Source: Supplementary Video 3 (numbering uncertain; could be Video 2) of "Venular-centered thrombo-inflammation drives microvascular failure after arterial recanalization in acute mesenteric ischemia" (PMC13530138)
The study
The authors clamp the superior mesenteric artery of anaesthetised C57BL/6J mice for 60 min, remove the clamp and follow the animals for another 60 min. They film the mesenteric circulation in living mice with a fluorescence macroscope and compare clamped with sham-operated animals.

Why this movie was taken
It belongs to the imaging of paired mesenteric arterioles and venules around clamping and recanalization. The image is a single greyscale fluorescence channel. The label is probably rhodamine 6G, injected intravenously to mark platelets and leukocytes, but the file does not say so. Nor does it state the treatment or the stage (before, during or after clamping). There is one panel and no printed clock. The paper's recordings lasted 10 s each; this file has 51 frames, and its frame interval is not stated. Scale bar 100 µm. No label says which vessel is which.

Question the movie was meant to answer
How do labelled blood cells behave in the mesenteric vessels at this stage of the experiment, and where are they?

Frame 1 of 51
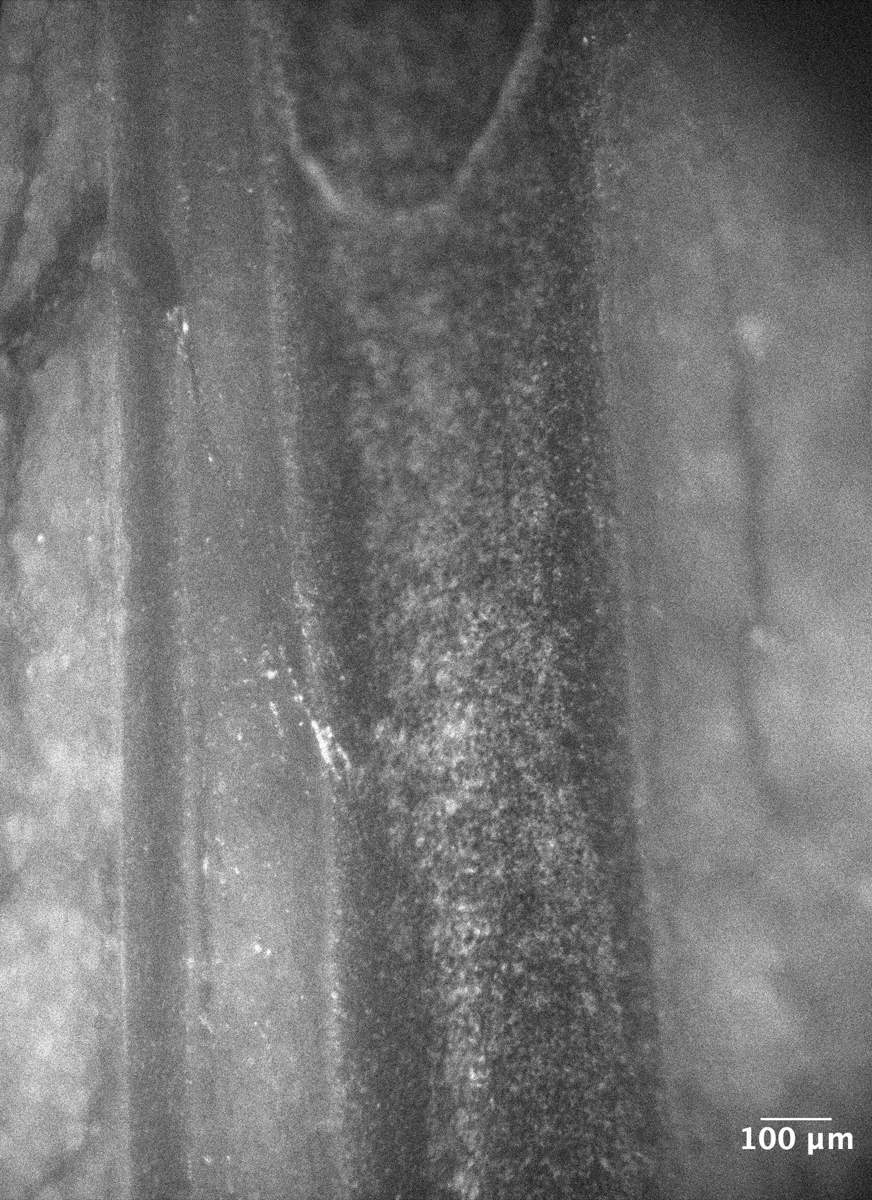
The mesentery carries paired vessels: arterioles bring blood from the superior mesenteric artery to the gut wall, and thinner-walled, wider venules drain it toward the portal vein. Here the broad vessel, roughly 450 µm across, is probably the vein, and the narrow, straight one beside it, about 100 µm, probably its artery. A curved wall at the top of the vein may be the crotch where tributaries join, although the vein's outer edges barely spread apart there, so a fold or the edge of a collapsed segment is possible.

Normally, flow keeps platelets and leukocytes moving. In other vascular beds, ischemia slows or stops flow, and activated endothelium captures these cells, especially in venules. Clamping and recanalization test whether this happens here and whether it reverses.

In this frame the vein's lumen is densely granular, with mottled, brighter clusters toward its centre, consistent with many labelled cells or with label in the wall. The grains are not drawn into streaks, which could mean slow or halted flow, or simply a short exposure. The presumed artery looks dark apart from faint specks, either because it holds few labelled cells or because fast flow blurs them. The brightest clusters lie along the vein's edge and between the vessels; they could be adherent leukocytes or platelets, or labelled cells in the surrounding tissue. A single frame cannot establish motion, adhesion or the stage of clamping.

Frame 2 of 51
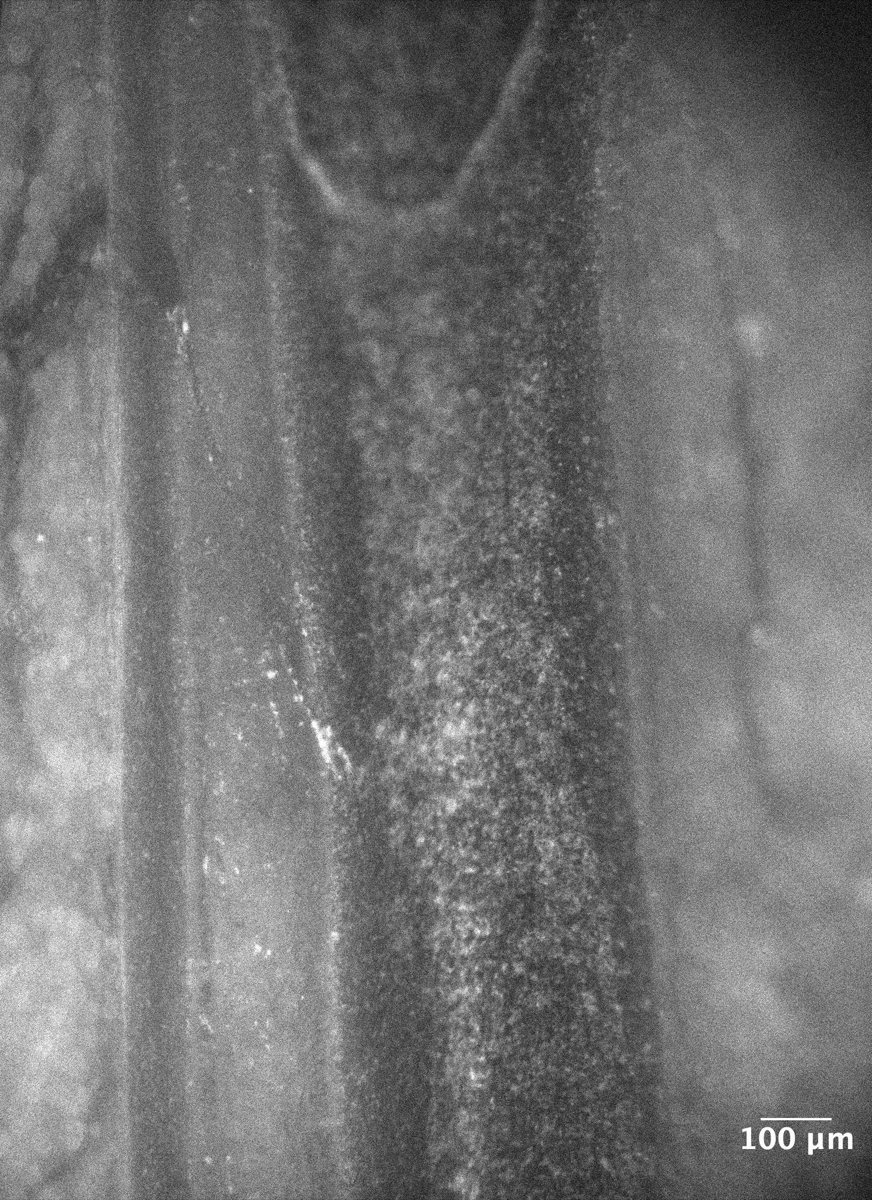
Blood along both margins of the vein is creeping, not streaming. The fine grains there keep much of their arrangement and shift together by only a few micrometres toward the crotch, so many of them are probably labelled cells suspended in nearly still blood rather than noise. Freely flowing venous blood would normally scramble such a pattern within a fraction of a second.

The coarse clusters along the centre of the lumen do not join even this small shift. They could be platelets and leukocytes held on the near wall, label in the wall itself, or blood that is fully at rest; one pair of frames cannot choose.

The bright clusters at the vein's edge and between the vessels stay fixed. One bright spot on the vein's edge is gone and a similar one lies about 85 µm farther up; because neighbouring grains moved so little, these are probably two cells rather than one travelling along the wall. In the presumed artery a faint labelled cell moves about 10 µm away from the crotch, but one step does not establish a direction.

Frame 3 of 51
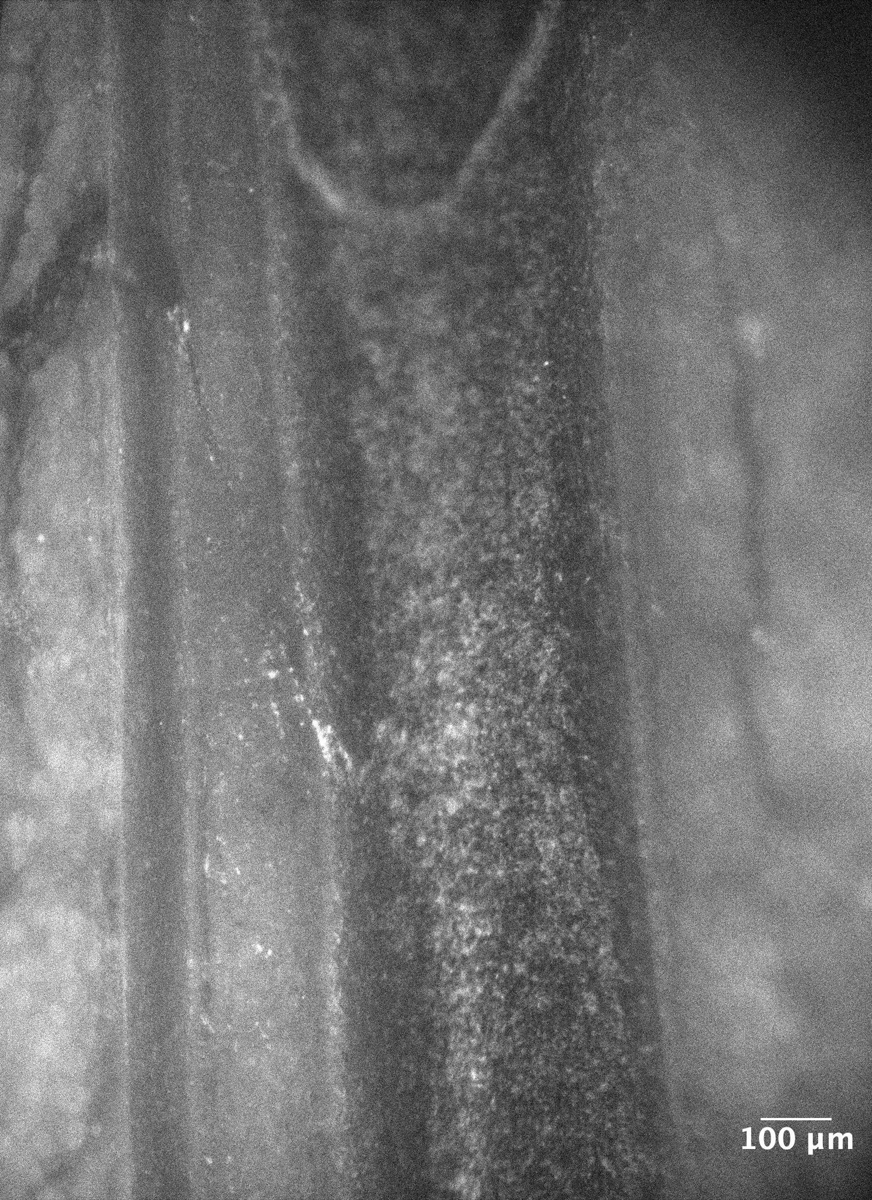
The vein's blood has been jolted while its central pattern stays in place. The arm of the crotch farther from the artery swings outward by about 7 µm, and along both margins the fine grains that matched in the last two frames lose their arrangement within this one interval. On the artery-facing side several smear lengthwise, as suspended cells do when pushed along during the exposure. A pressure change in a tributary, breathing or a tug from the gut could both bend the wall and push nearly standing blood.

The coarse clusters in the middle and lower lumen do not move with the jolt, which favours attachment to the wall, or label in it, over freely standing blood.

The discrete bright spot on the vein's edge has faded into a diffuse band, with no matching spot farther along to show it travelling. In the presumed artery the faint labelled cell advances again, by about 13 µm in the same direction. If the 51 frames span the paper's 10 s, that is some 60 µm/s, far slower than cells carried freely in an artery, so it may be rolling along the wall.

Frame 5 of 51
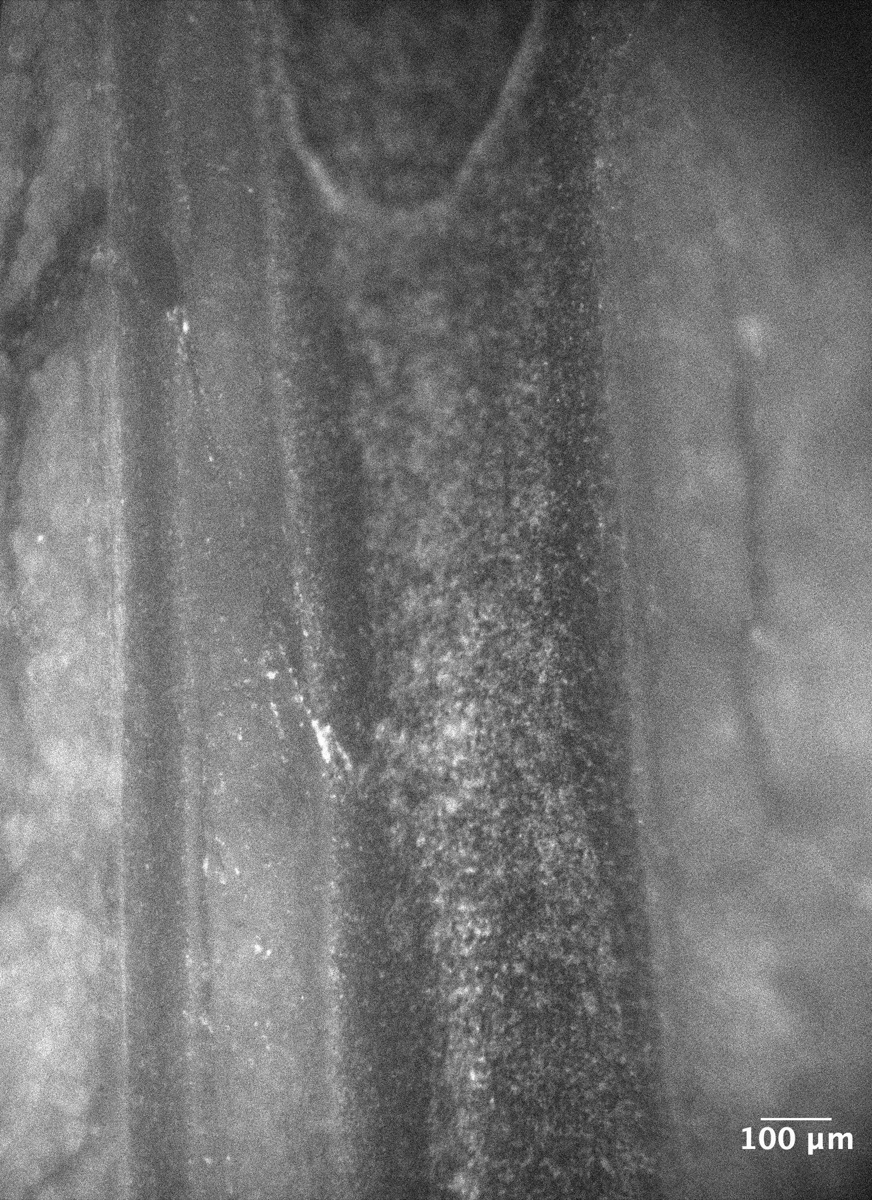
The vein's blood is settling back after the jolt. The far arm of the crotch has drawn inward again by about 10 µm, and what remains of the marginal grain pattern lies roughly 10 to 20 µm nearer the crotch than it did before the jolt. The wall's return and the shift of the cells probably belong to one disturbance, such as a breath, a gut movement or a pressure change. Blood that is pushed only this far is almost stagnant.

Distinct clusters in the middle and lower lumen again stay within a few micrometres, with no drift either way, so attachment to the wall or label in it remains the better reading.

On the artery-facing wall, bright spots show at frame 4 at both places where the earlier edge spots lay, then weaken. They are therefore probably two sites held on the wall that brighten and dim, not one travelling cell. The labelled cell in the presumed artery has almost stopped, advancing only about 3 µm in two frames, as a rolling cell can when it briefly holds on. The clusters between the vessels stay fixed.

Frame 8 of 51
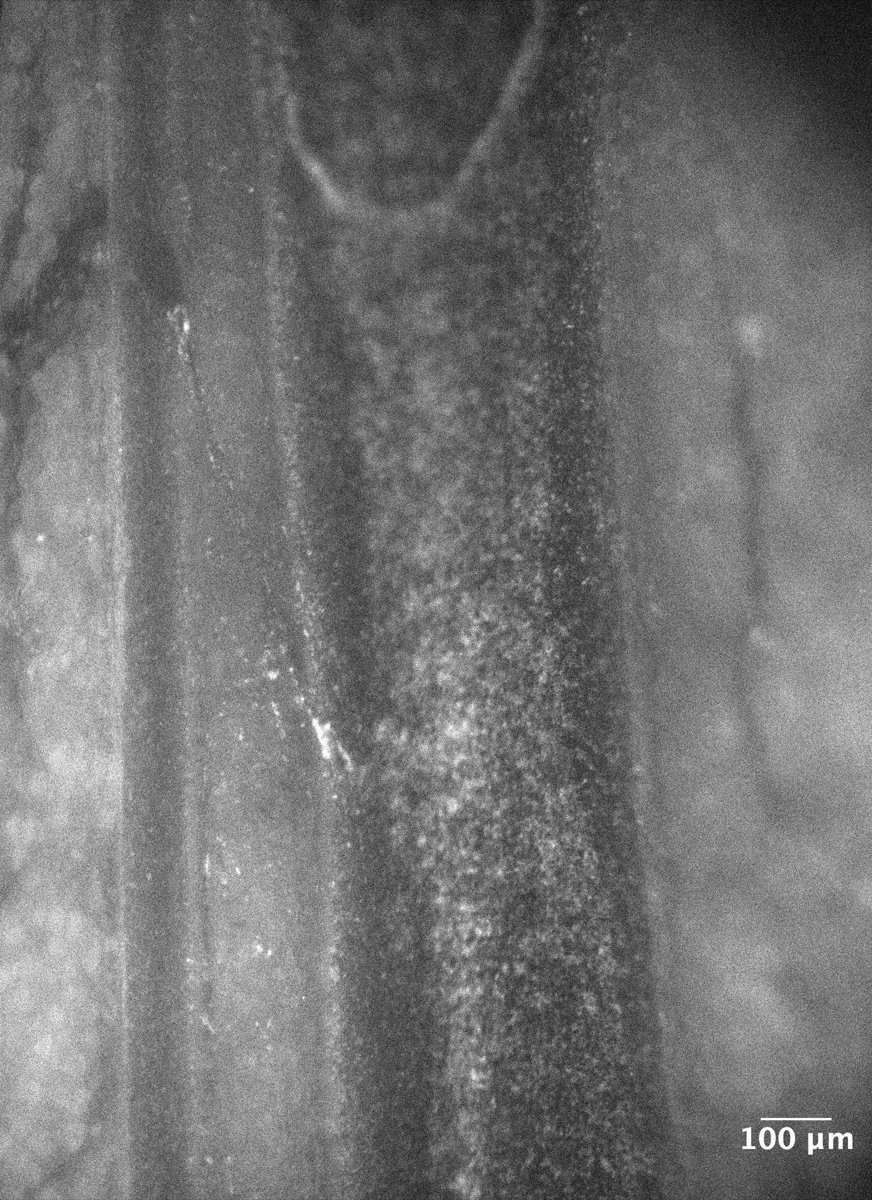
The vein's blood reverses its slow drift. Along both margins the fine grains hold their arrangement well enough to follow: they pause around frames 5 to 6, then move together away from the crotch, by about 1 to 4 µm per frame at first and faster toward frame 8. Cells on opposite sides of the lumen move in step, which marks them as suspended in one slowly shifting column of blood and not as noise.

The coarse central clusters persist through every frame without joining this motion, so they are not part of the moving blood.

One blurred bright patch on the vein's margin beside the artery, roughly 300 µm beyond the large bright cluster, keeps its position over the last three frames. It could be a wall-attached leukocyte or platelet clump, or suspended cells near their turning point.

In the presumed artery the same labelled cell moves on by about 14 µm away from the crotch. It has now gone one way since the first frame while the vein's cells have changed direction, so it is not simply carried by the vein's disturbance. The arms of the crotch do not draw any closer.

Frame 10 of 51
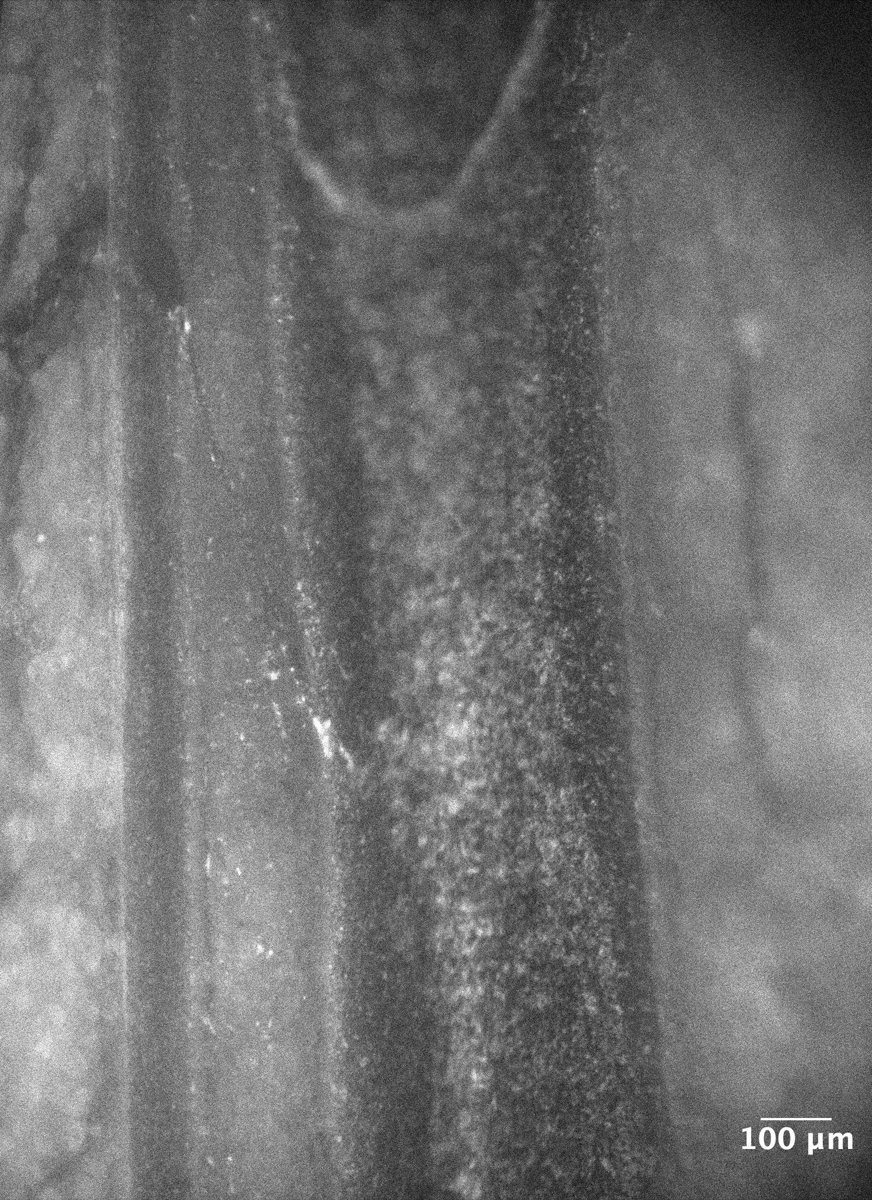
The vein's blood is still sliding away from the crotch and has sped up. Fine grains along both margins shift together by about 4 to 6 µm in each frame, up to 30 µm/s if the file spans 10 s, while the coarse clusters in the middle of the lumen stay put beside them. Slow blood is therefore passing a fixed layer. That layer could be platelets and leukocytes held on the near wall, but rhodamine 6G, if used, can also enter endothelial cells (shown in culture, PMC4281367), so part of the pattern could be the vessel wall itself.

The large bright cluster at the vein's edge has begun to slide. Since frame 5 it has moved about 5 µm toward the crotch, against the direction of the nearby grains, while a strand just beyond it keeps its place along the vessel. It is therefore not carried by the blood; the vein wall and the tissue beside it may be slipping past each other.

In the presumed artery the labelled cell advances another 9 µm in its earlier direction.

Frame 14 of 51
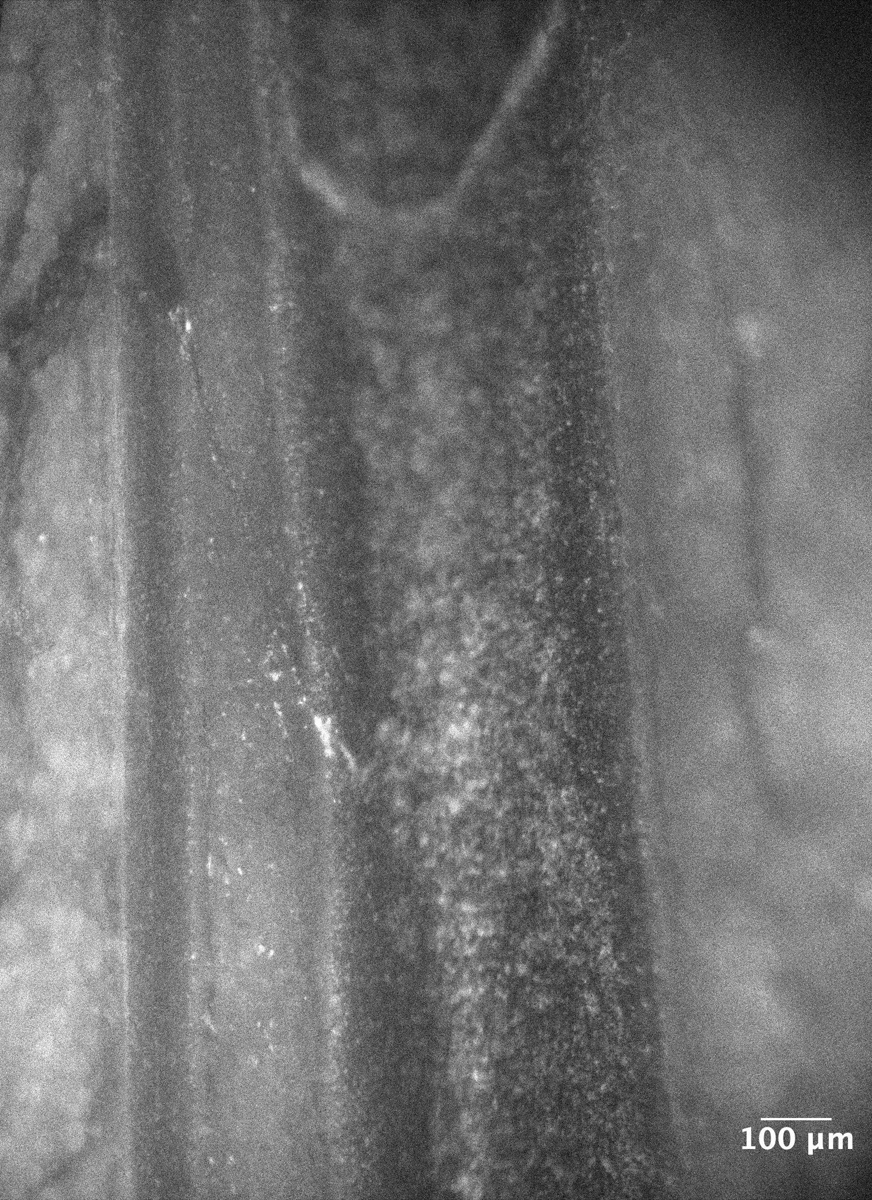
The vein's blood comes almost to rest and is then jolted again. Fine grains along both margins slow to about 1 µm per frame by frame 12, still moving away from the crotch. In the last interval one arm of the crotch swings outward by about 17 µm and the marginal pattern is suddenly scrambled, with the best remaining match suggesting a further push away from the crotch on the artery-facing side. This repeats the earlier sequence of a wall swing and a disturbed blood column, with 11 frames between the two swings.

A compact bright spot on the artery-facing edge, roughly 290 µm beyond the large bright cluster, shows for three frames and fades in this one. It drifts a few micrometres with the grains around it, so it need not be a cell that paused on the wall and then left. It lies within a few micrometres of a spot seen in frames 2 and 4.

The central clusters keep their places, while the large cluster at the edge slides only about 2 µm more. The labelled cell in the presumed artery advances by about 19 µm, unhurried by the swing.

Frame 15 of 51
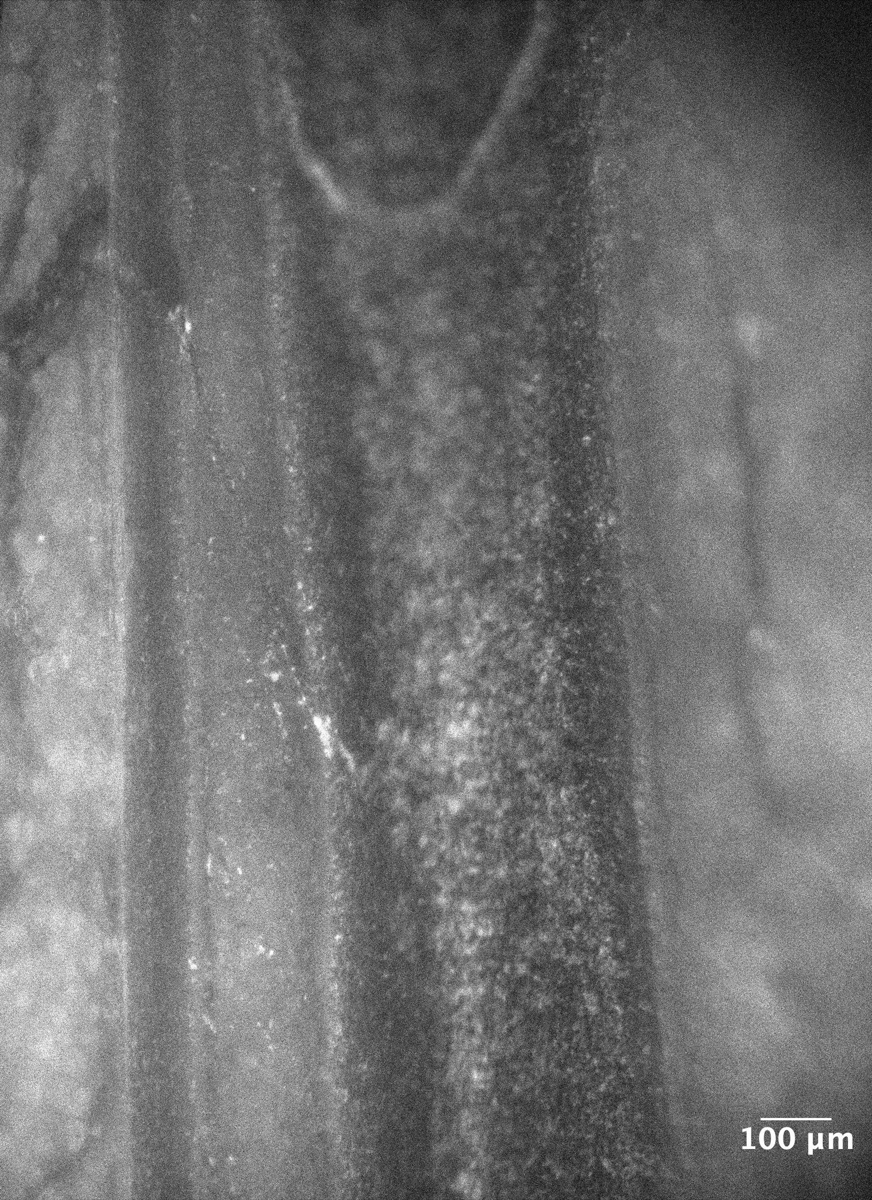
The vein's confluence is flexing back. The arm of the crotch that swung outward in the previous interval has returned by about 16 µm, while the base of the crotch and the bright tissue spots beside the artery barely move. The motion is local, so the whole mesentery is not sliding and the vein is not progressively collapsing. A pressure change in a tributary or a local tug from breathing or the gut could bend the wall.

The blood responds as it did after the first swing. Fine grains along the margins are rearranged within this single interval; the match is weak, but its best fit is a shift of about 20 µm back toward the crotch. The coarse clusters below the crotch keep their places and follow neither the arm nor the blood, which fits material held on the vein wall, or label in the wall itself, and not freely standing blood.

A compact bright spot appears near the vein's far margin, where a fainter one showed earlier; a site on the wall is as likely as a passing cell. The labelled cell in the presumed artery moves on by about 4 µm.

